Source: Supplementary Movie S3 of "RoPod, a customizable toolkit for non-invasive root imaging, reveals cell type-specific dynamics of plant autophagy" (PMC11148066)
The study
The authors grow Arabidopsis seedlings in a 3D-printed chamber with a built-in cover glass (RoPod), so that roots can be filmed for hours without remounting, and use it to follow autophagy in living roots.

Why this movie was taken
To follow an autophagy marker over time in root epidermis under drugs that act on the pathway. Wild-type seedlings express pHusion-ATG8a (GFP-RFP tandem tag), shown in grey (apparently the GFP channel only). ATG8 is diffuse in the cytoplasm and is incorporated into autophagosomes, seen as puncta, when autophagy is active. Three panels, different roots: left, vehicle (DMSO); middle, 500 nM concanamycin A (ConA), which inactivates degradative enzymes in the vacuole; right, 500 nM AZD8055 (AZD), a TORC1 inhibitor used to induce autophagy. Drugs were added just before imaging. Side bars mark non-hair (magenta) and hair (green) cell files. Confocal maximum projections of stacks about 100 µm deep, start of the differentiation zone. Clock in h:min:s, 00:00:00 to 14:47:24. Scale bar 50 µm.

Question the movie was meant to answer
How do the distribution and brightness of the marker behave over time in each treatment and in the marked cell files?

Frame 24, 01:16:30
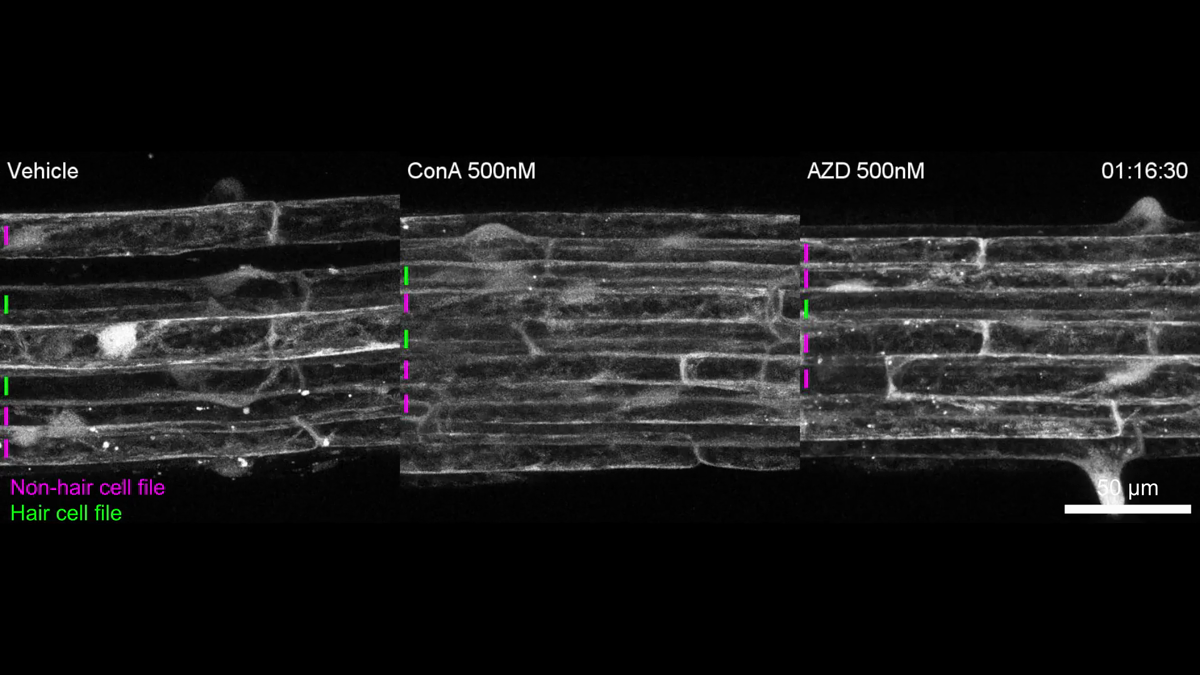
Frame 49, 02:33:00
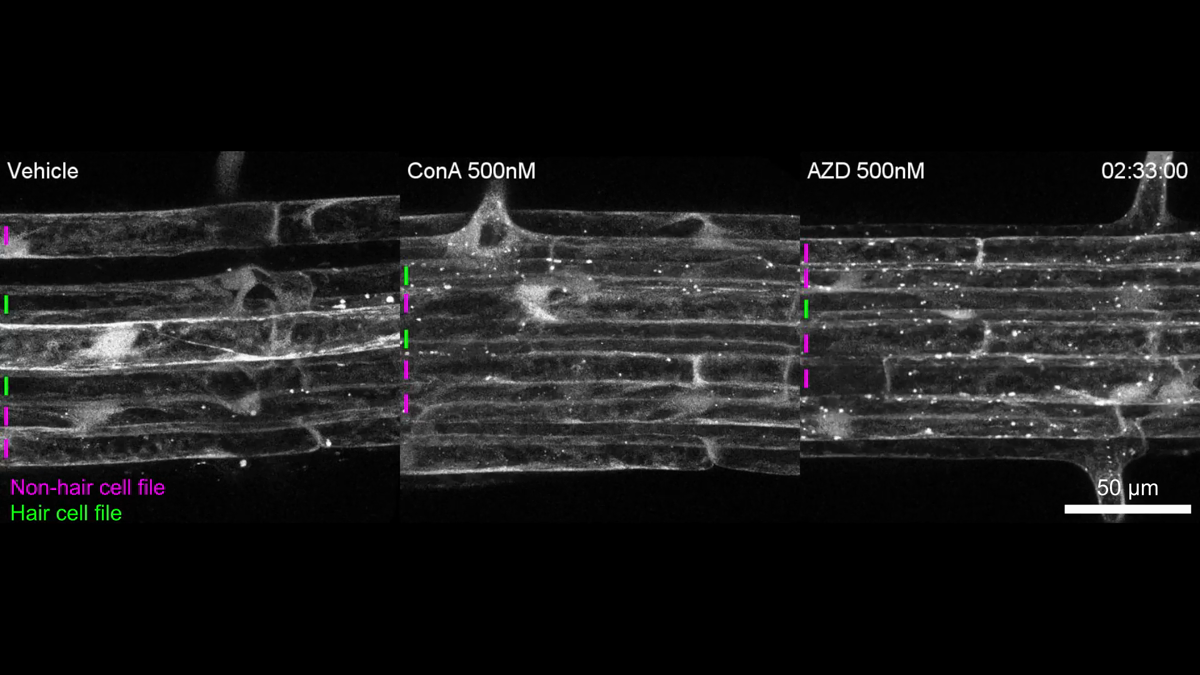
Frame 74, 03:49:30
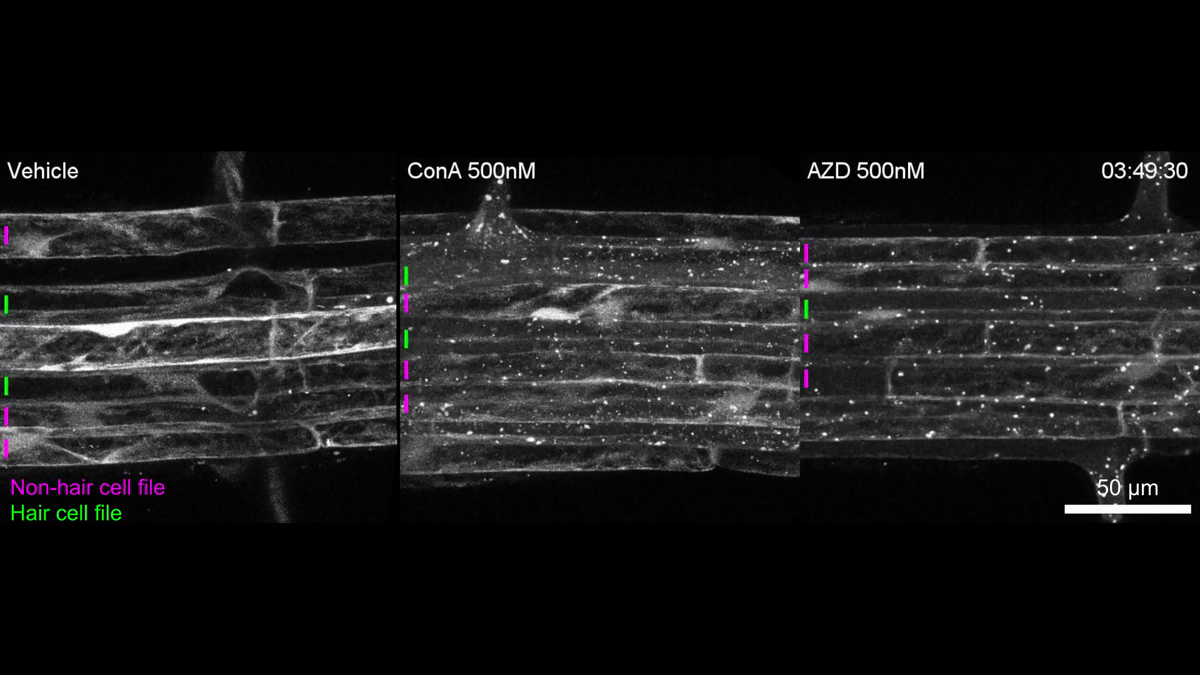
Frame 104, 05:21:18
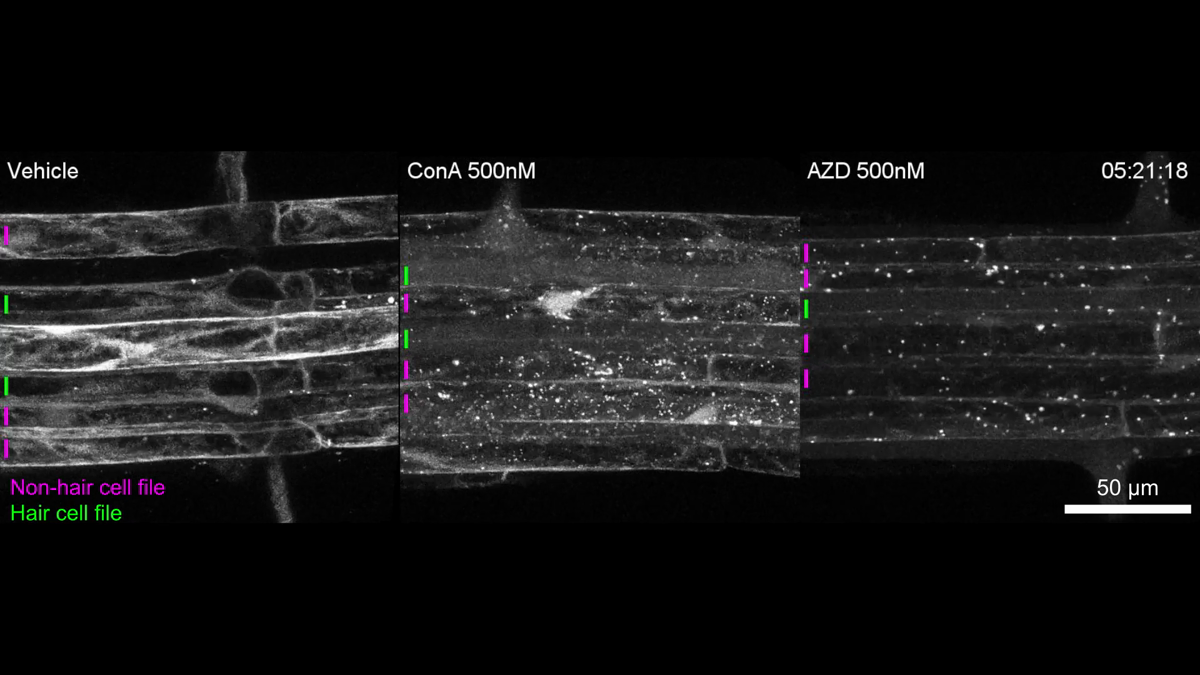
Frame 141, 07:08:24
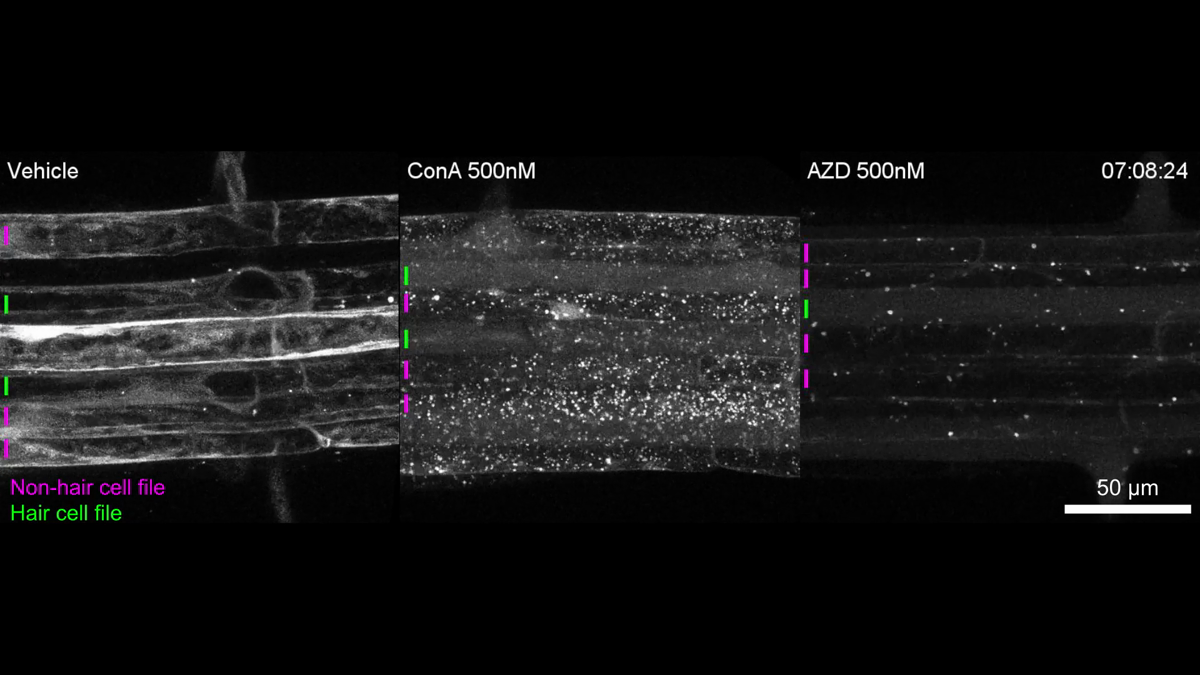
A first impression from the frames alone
Hair cells gain puncta among the first, then lose them and turn hazy while non-hair cells are still filling. Frames: a hair file and the hair base gain puncta at about 02:02 to 02:33, the base is rich in bright puncta near 03:18, then clears by about 04:35 with a smooth haze left in the dark interior. Inference: cargo arrived early and broke open, releasing GFP into a poorly acidic vacuole, so few late puncta may mean fast disassembly rather than low autophagy. An endpoint image would rank the cell types in the opposite order from an early one.

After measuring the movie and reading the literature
Hair cells glow; only some lose autophagy dots
In one root treated with concanamycin A, the dimmest parts of all five root-hair-file regions measured brightened into a smooth haze between about 3 and 6 hours, but only three of the five lost autophagy dots, so the haze does not track dot loss and its cause is untested.

Concanamycin A (ConA) stops breakdown in the plant vacuole, so autophagic bodies should pile up as dots. The first reader saw hair cells gain dots early, lose them and turn hazy, and proposed that the bodies had burst.

The test of that link came out against it. I measured five hair-file regions in the single ConA root (four in marked files, one in a probable hair file). The dim floor of the signal rose in 5 of 5 between about 3 and 6 h. Dots fell in only 3 of 5. The two regions without lasting loss brightened as much as the three that lost dots. The floor also began rising before large bodies peaked, and rose more than the dot signal that disappeared. The budget is rough, because these are display-scaled projections. No rupture can be seen at 15 min sampling.

What is seen: early bodies at the hair base that thin out but do not stay away; a roughly threefold drop in the upper marked file, robust to threshold; dots rising in 5 of 5 non-hair regions; and a smooth interior in hair files, with one end wall ending darker than the cell. The floor rise was +7 to +10 in hair regions and -3 to +5.5 in non-hair regions, so the gap is modest, and median brightness does not separate the two types at all. Hair files did not show the rise in vehicle (0 of 2) or AZD (0 of 1).

What is inferred: the haze is soluble GFP in the vacuole, from ongoing delivery or from brightening as ConA raises pH. The paper's own vacuole-marker image shows one evenly green hair cell, the autophagy-deficient image lacks such fill, and both chemical routes are known. There is no tonoplast marker in this root. Why some cells lose dots is untested; movement into the growing hair, early cytoplasmic bodies and fast break-up all remain open.

AZD adds a caution. Its hair file also looks smooth and outshines its neighbours, up to 2.8-fold at 10 h, but its signal is falling, only more slowly. Hair files may hold on to marker for reasons apart from ConA.

The flip in ranking between early and late endpoints is not new. The source plots it and tests it at 4 and 12 h, and a later study with 2 h ConA fits the early phase. New here is only the haze, in one root, and that it does not follow dot loss.

To decide it: the RFP channel of this tandem reporter plus a tonoplast marker, in single planes every minute, with hair and non-hair cells counted in several roots.

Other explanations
1. ConA brightening of GFP already in the lumen as sole cause: about 25%. For: rise starts before puncta fall and is similar whatever puncta do. Against: still climbing at 8-12 h, when out-of-focus blur may also add.

2. Hair-file property independent of ConA: about 30% as a contributor. For: AZD hair file is smooth and outshines non-hair files, ratio 1.2 at 1-3 h to 2.8 at 10 h. Against: AZD hair floor falls (-4.6) and vehicle hair floors do not rise, so the ConA rise needs ConA; AZD shows only slower loss, one file, cortical cytoplasm not excluded.

3. Haze is cytoplasm spreading, scatter or a floor effect: about 20%. For: the median does not separate types; no tonoplast marker. Against: inverted end wall.

4. Bodies leave into the hair or are diluted by expansion: about 30% for part of the puncta loss. For: bodies move through the hair base and the hair leaves the field. Against: one clearing cell shows no hair in view.

5. Early large bodies are cytoplasmic autophagosomes or ConA-altered endosomes: about 30% for part. For: large, elongated, in base cytoplasm. Against: source reports no ConA puncta induction in atg5/atg7.

6. Bodies break up quickly inside the vacuole: about 25% for part of the loss. Untested.

7. Drift, focus, bleaching, threshold: about 5%. Neighbours gain puncta in the same frames; the drop holds at four thresholds.

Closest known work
Nearest: PMC11148066 (source, opened). Same movie, early hair peak, plateau, late non-hair excess. Left as new: the floor rise in 5 of 5 ConA hair regions of one root and its independence from puncta loss.

PMC13197226 (passages opened): more GFP-ATG8 puncta in hair-forming cells after 2 h of 2 uM ConA, or salt plus ConA. Same early ranking; no long time course or diffuse lumen signal in the passages read.

PMC13377104 (passages opened): enzymes that break autophagic bodies; ConA reveals vacuolar GFP otherwise quenched, with LCAT3-GFP sometimes diffuse in the lumen. No hair/non-hair comparison found.

PMC6016017 (passages opened): free GFP released from GFP-ATG8a, mostly blocked in atg7; blot, no cell types.

PMC9083259 (passages opened): same free-GFP principle in rice.

PMC7139740 (review, not opened).

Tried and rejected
- Haze tied to puncta loss: came out against; haze rises equally in 2 hair regions without lasting loss.
- Loss as a rule for hair cells: rejected, 3 of 5.
- Haze supplied by visible lost bodies: fails a rough signal budget.
- Median brightness as a haze measure: does not separate hair from non-hair; only the floor does, with a modest gap.
- Haze as hair-only at late times: cannot be claimed after about 9 h, when non-hair floors rise too, dense puncta blur being likely.
- AZD haze as a gain: rejected, slower fall only.
- Threshold, saturation, splicing artefacts: rejected.
- Single rupture events: not testable at 15 min.
- Hair versus non-hair vacuolar pH in the literature: two searches, nothing relevant; weak negative.

